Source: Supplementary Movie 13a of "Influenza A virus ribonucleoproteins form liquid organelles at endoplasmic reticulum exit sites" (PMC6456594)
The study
The authors film human A549 lung epithelial cells infected with influenza A virus (strain PR8) to study the cytosolic viral inclusions, spots where viral ribonucleoproteins (vRNPs: viral RNA, nucleoprotein and polymerase) gather, and how these behave when the cell's surroundings are changed.

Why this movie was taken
It is the first half of a control pair, recorded before regular growth medium was added; 13b follows the addition. The matching tests add water (hypotonic shock) or 5% 1,6-hexanediol. The cell was infected with PR8 virus carrying the polymerase subunit PA fused to GFP, at an MOI of 10 (the figure legend says 5), and filmed 16 h after infection. Single panel, live confocal imaging, one channel in greyscale: brightness reports PA-GFP. Nothing is added during this clip. One frame every 2 s, 31 frames; the printed clock (read as min:s) runs from 00:00 to 01:00. Scale bar 10 µm.

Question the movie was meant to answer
How is the PA-GFP signal distributed in an infected cell, and how does it behave over one minute without treatment?

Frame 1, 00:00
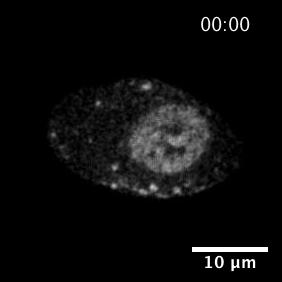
This A549 cell is late in infection, with influenza polymerase both in the nucleus, where the virus copies its genome, and in cytosolic foci where exported genomes probably gather. From other work, newly made PA enters the nucleus with PB1 and joins PB2 to form the polymerase that transcribes and replicates viral RNA. Progeny vRNPs then leave by the CRM1 export route, engage Rab11 on recycling membranes and collect in inclusions, thought to be where the eight segments meet before budding.

Here PA-GFP fills a nucleus about 10 µm across, well above the dim, diffuse cytosol, so a large polymerase pool remains there at 16 h. It is depleted from several internal patches, probably nucleoli, though no nucleolar marker confirms this. In the cytosol, roughly ten compact foci, about 1 µm or less, lie mostly near the cell edge, with a cluster and a thin discontinuous line of signal along one margin. These are likely inclusions, but PA-GFP alone cannot prove that they hold complete vRNPs or show whether the marginal signal is at the membrane.

One still cannot separate liquid from solid foci. This untreated minute sets their baseline motion and persistence, against which medium, water or hexanediol can be judged.

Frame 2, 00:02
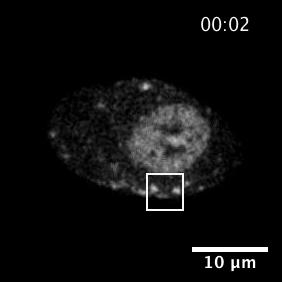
The larger viral inclusions keep their PA-GFP over these two seconds, while several smaller foci change in brightness. The two foci below the nucleus that the authors have now boxed, about 3 µm apart, stay within a few tenths of a micrometre of where they were, as does the bright one at the opposite margin. They are therefore not carried off in a fast directed run here; tethering to membrane or crowding by cytoplasm could hold them, but PA-GFP shows neither.

The focus between the nucleus and the lower margin fades to a faint smear, its neighbour at the edge dims, and a compact spot sharpens farther along that edge. Most likely these small inclusions drift through a thin confocal slice; dissolving or assembling this fast is less likely, but a single plane cannot exclude it.

The nuclear polymerase pool and its depleted patches are essentially unchanged, so no net export is detectable on this timescale.

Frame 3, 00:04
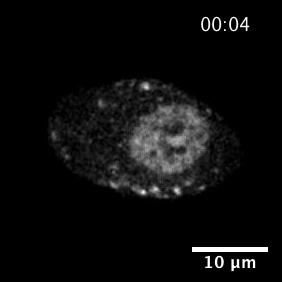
The inclusions along the lower margin persist as separate PA-GFP foci, jostling locally rather than travelling. The pair boxed a moment ago keeps its roughly 3 µm spacing and shows no sign of fusing. Just beside it, signal that was a stretched smear now has a compact bright peak, perhaps because an inclusion moved into the focal plane or neighbouring material gathered. The box outline covered part of this spot at 00:02, but its peak is about 45% above its level at 00:00, whereas the nucleus is only about 9% brighter, so most of the gain is local.

The edge focus that dimmed earlier is brighter again, which favours small movements through the optical section over dissolution, although noise could contribute. On the far side of the cytosol, a fainter focus shifts about 0.3-0.4 µm and looks elongated. That is compatible with diffusion or a short transport step; one displacement cannot tell them apart.

The nuclear polymerase pool stays high, and its depleted patches keep their positions, with their slightly crisper outlines probably within frame-to-frame noise.

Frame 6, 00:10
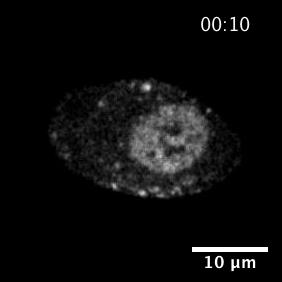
One inclusion of the boxed pair, the one nearer the narrow end of the cell, loses its compact form. It stays bright, though elongated, until 00:08, then by 00:10 becomes two or three dimmer PA-GFP points within about 1 µm. At the same moment a broad, faint patch becomes more distinct about 1.8 µm away, on the nuclear side; weak signal was already there at 00:04. A deformable inclusion could be dividing and passing material to this patch, or a cluster of small vRNP-bearing vesicles could be loosening. A tilt or drift partly out of the optical section would look much the same, and one frame cannot separate these. Its partner broadens and dims but stays in place, so the two have not fused.

Other inclusions hold their ground: the bright one at the opposite margin and two along the lower edge persist through all 6 s. The fainter focus that shifted earlier is compact again and nearly stationary, which weakens the case for sustained transport. The edge focus nearest the narrow end has faded since 00:04, while one beside the nucleus has sharpened, so brightness turnover is local rather than a general loss.

The nuclear polymerase pool and its depleted patches show only flicker.

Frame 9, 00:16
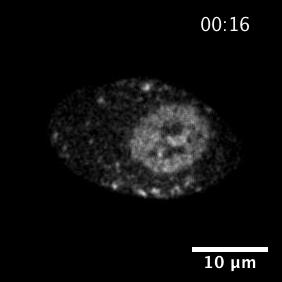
The inclusion of the boxed pair that had broken into points keeps a remnant in place: for all 6 s its PA-GFP stays within about 1 µm, as a small arch or partial ring around a dimmer centre. Meanwhile the patch on its nuclear side strengthens and draws out into a short streak, about 1.5 µm from the arch. The arch alone would fit a loose cluster of vRNP-bearing vesicles or a deformed inclusion, near the resolution limit. A patch growing beside it just after the inclusion lost signal keeps partial division open, though an unrelated body entering the section would look the same.

The inclusion's partner stretches along the cell edge until 00:14, then is compact and brighter at 00:16, while the neighbouring edge inclusion becomes elongated. Such reversible changes suggest soft or clustered material, but rotation or focal drift could mimic them.

The fainter focus on the far side of the cytosol shifts about 0.4 µm toward the cell edge, still compatible with local diffusion or a short tethered step. The small focus beside the nucleus fades after 00:10, probably by leaving the section. The bright inclusion opposite the boxed pair stays in place, and the nuclear polymerase pool shows no net loss.

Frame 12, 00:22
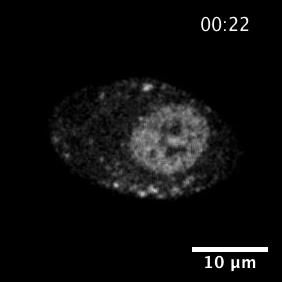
The inclusions along the lower margin keep reshaping and shifting over fractions of a micrometre without merging. The patch on the nuclear side of the loosened inclusion peaks at 00:20 as an oblique streak about 1.6 µm long, then dims at 00:22. Two points of the old arch face it, but no continuous bridge is resolved, so elongation of a vesicle chain, material shed by the inclusion and a separate body in the section all remain possible. The arch itself blurs into one dimmer patch by 00:22, still in place.

The boxed inclusion farther from the narrow end and its edge neighbour stay separate, their spacing varying between about 1.5 and 1.8 µm. The neighbour regains a compact form while the boxed one stretches, so elongation again looks reversible.

The fainter focus on the far side moves another 0.6 µm or so toward the cell edge while dimming. Two successive steps the same way partly reopen the case for transport, but about 0.1 µm/s is slow beside the 1.45 µm/s averaged by motile vRNPs in canine kidney (MDCK) cells (PMC3120830), so drift or intermittent, tethered movement is as likely.

The nuclear pool shows no net loss; its small depleted patch comes and goes within flicker.

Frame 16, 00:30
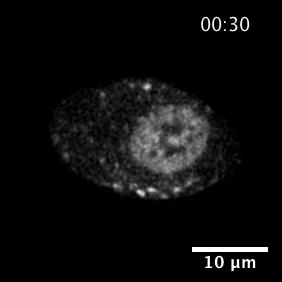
The inclusions keep reshaping reversibly rather than dividing or merging. The boxed one that had loosened into an arch and then a dim patch is elongated through 00:28, and by 00:30 its PA-GFP is again a compact bright spot in nearly the same place. The streak on its nuclear side condenses to a bright point at 00:26 and fades by about a quarter at 00:28, just before that recovery. Material rejoining the inclusion would give this order, as would two bodies turning through the focal plane; either way, irreversible fragmentation is unlikely.

The edge neighbour of the other boxed inclusion brightens by about 30% between 00:24 and 00:28. It and the partner lengthen until almost touching at 00:28, yet remain two peaks about 1.5 µm apart at 00:30, so proximity alone has not produced fusion.

The fainter far-side focus blurs near 00:26, then reappears compact within about 0.3 µm of its 00:22 position. Without a third step toward the edge, local or tethered movement now looks likelier than sustained transport. The bright inclusion opposite stays put while becoming rounder, and the nuclear polymerase pool and its main depleted patches show no net change.

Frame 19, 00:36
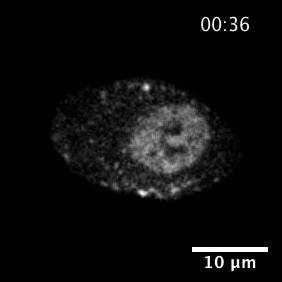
The inclusion of the boxed pair farther from the narrow end loses its compact form, now behaving as its partner did earlier. Its PA-GFP peak falls by about 30% from 00:30 and by 00:36 is a faint, arched strand beginning beside its edge neighbour. The neighbour moves in the other direction: it shifts only 0.2-0.3 µm and stays at its new, higher level, about a third above its 00:22 peak. Since 00:22 the signal gained by one roughly matches that lost by the other, as it would if material were passing along the strand. It is not proof, because isolated inclusions also drift in brightness by similar amounts, and opposite focal shifts could mimic an exchange.

The inclusion that had just become compact again keeps its peak brightness but lengthens toward the streak on its nuclear side, forming an interrupted line by 00:34. It is deforming or contacting that material rather than dispersing. The far-side focus blurs where it was, giving no further sign of transport.

The bright inclusion opposite remains round and almost stationary, which makes a wholesale focus shift less likely. The nuclear polymerase pool and its main depleted patches show no net change.

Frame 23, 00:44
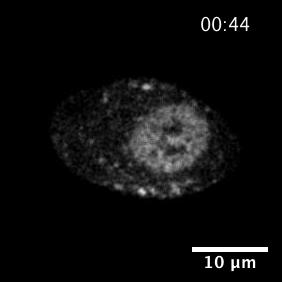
The boxed inclusion farther from the narrow end and its edge neighbour do not complete a merger. The PA-GFP strand beside the neighbour persists at 00:38, resolves into two dim points by 00:40, and regathers into a small spot by 00:42-00:44, about 1.4 µm from the neighbour. The neighbour is brightest at 00:40, while its partner is at its loosest, and falls back by nearly a fifth by 00:44 as the partner regathers; it is still brighter than around 00:20. This opposite swing fits a partly reversible exchange of material, but loosening and regathering of vesicle clusters in a thin section fits as well.

The other boxed inclusion remains broad, its signal gathering into a denser patch at 00:42 and becoming irregular again by 00:44. The bright inclusion opposite stretches along the cell edge without travelling, extending this shape change to a separate region. The far-side focus reappears compact at 00:44, about 0.7 µm back from the edge, which speaks against steady outward transport. A small focus deeper in the cytosol sharpens at 00:38 and stays put for 6 s, probably held locally or diffusing slowly.

The nuclear polymerase pool may dim slightly, but without a matching cytosolic gain, bleaching or flicker is likelier than export.

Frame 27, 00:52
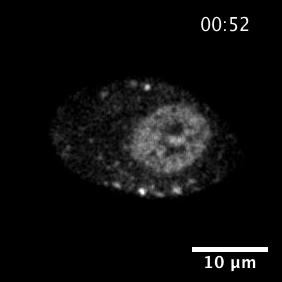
The inclusion of the boxed pair nearer the narrow end gathers up again, its second recovery in this minute. Its PA-GFP is irregular until 00:46, compact and bright by 00:48, and still one main spot at 00:52, in nearly the same place. This repeated return favours one deformable body or a tethered vesicle cluster over fragmentation, although movement through the section could still contribute.

Its partner stays loose, ending as a faint spot and a separate streak along the cell edge. The edge neighbour stays compact and almost still and is bright again, about a third above its level around 00:20, so its gain has lasted while the partner has not recovered. Lasting transfer is possible, but no merging of the two is seen. The stretched inclusion on the opposite margin rounds up by 00:50-00:52, as a soft body relaxing under surface tension would, but its shape is near the resolution limit; a weaker focus about 1.9 µm along the same edge sharpens at 00:46. The small focus deeper in the cytosol dims.

The fainter far-side focus returns about 0.7 µm, nearer the edge and close to where it was at 00:30, so it is moving back and forth rather than being carried outward. The nuclear polymerase pool and its depleted patches show only flicker.

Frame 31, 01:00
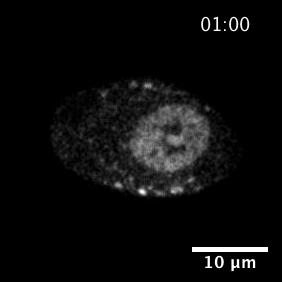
The inclusions end the untreated minute still deforming in place. The boxed inclusion nearer the narrow end loses its compact form again at 00:54, as the material on its nuclear side briefly sharpens; it stays dim and broad through 00:58, and at 01:00 is brighter but drawn out along the edge for about 1.5 µm. Its partner brightens briefly at 00:56, then fades to a smear, while the edge neighbour stays compact, nearly unmoved and about a third brighter than around 00:20. The pair has therefore become unequal without a visible fusion.

On the opposite margin, the rounded inclusion loses about a third of its peak and stretches again from 00:54. Its roundness was brief, which weakens my surface-tension reading: after fusing, native influenza inclusions relaxed to spheres in about 6 s (PMC10154025), and a simple droplet should then stay round unless something pulls on it. A tethered vesicle cluster, an active cytoplasm or drift out of the section could account for the change. A small focus beyond the nucleus sharpens by 00:58, probably by entering the section.

The nuclear pool is only a few percent below its early level, and the patches it avoids are steady. Without treatment, then, PA-GFP inclusions persist with local motion and reversible shape change, but this alone cannot establish that they are liquid.

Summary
In an infected cell, newly made PA joins the viral polymerase in the nucleus. From other work, completed vRNPs are then exported and gather on Rab11-bearing membranes as cytosolic inclusions. At 16 h, this cell shows both ends of that route: PA-GFP fills the nucleus except for a few patches, probably nucleoli, and forms small foci, mostly near the cell edge.

Over the minute the nuclear pool falls by only about 4%, without a cytosolic gain, so bleaching is likelier than export. Most of the brighter peripheral inclusions stay within a few tenths of a micrometre of their starting places while their shapes change. One boxed inclusion loosens at 00:10, as a patch strengthens on its nuclear side, and is compact again at 00:30 and 00:48. Its partner becomes a strand beside an edge neighbour by 00:36 and ends faint, while that neighbour brightens by about a third. No completed fusion is seen. Smaller foci fade and appear, probably by crossing the optical section. Tethered vesicle clusters or deformable condensates could both behave this way.

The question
The movie answers the distribution part clearly for this one cell and plane: PA-GFP is high in the nucleus, low and diffuse in the cytosol, and concentrated in peripheral foci (00:00, 01:00). It answers the behaviour part only partly. Without treatment, the major inclusions neither dissolve together nor travel far, so a rapid, cell-wide loss after hexanediol or water would stand out against this baseline. Reversible loosening is visible at 00:10, 00:30 and 00:44–00:48, but focal movement may contribute. In Movie 2 of the same study, another untreated cell, two inclusions merge into one compact spot within about 10 s; no pair does so here. The movie does not establish liquid behaviour, vRNP content or membrane association, and the effect of adding medium must come from 13b.

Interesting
First, from about 00:28 the edge neighbour stays some 25–35% brighter than at 00:10–00:22, while the boxed partner beside it loses about a third of its peak. Until about 00:40 their summed signal is nearly constant, so material may pass between them. Isolated inclusions also change by up to a quarter or more, so opposite focal shifts could do the same. Confidence is low. Photoactivating one inclusion and following both in fast 3D imaging would test transfer.

Second, the fainter far-side focus ends about 1.4 µm from its start and about 1 µm nearer the cell edge. Most of that shift comes between 00:10 and 00:22; afterwards it moves back and forth. One slow transport step or biased drift is possible. Confidence is low, because it blurs and its identity may switch. Tracking many foci with labelled Rab11 and microtubules, with and without nocodazole, would help, although in A549 cells PA-GFP foci keep much of their motion in nocodazole (PMC6946661).

Third, the nuclear patches lacking PA-GFP keep their positions, with a polymerase-rich strip between them. They may be nucleoli that exclude polymerase. I am confident of the patches, moderately so of their identity. Fibrillarin or nucleolin co-labelling, with DNA and viral RNA probes, would test this.

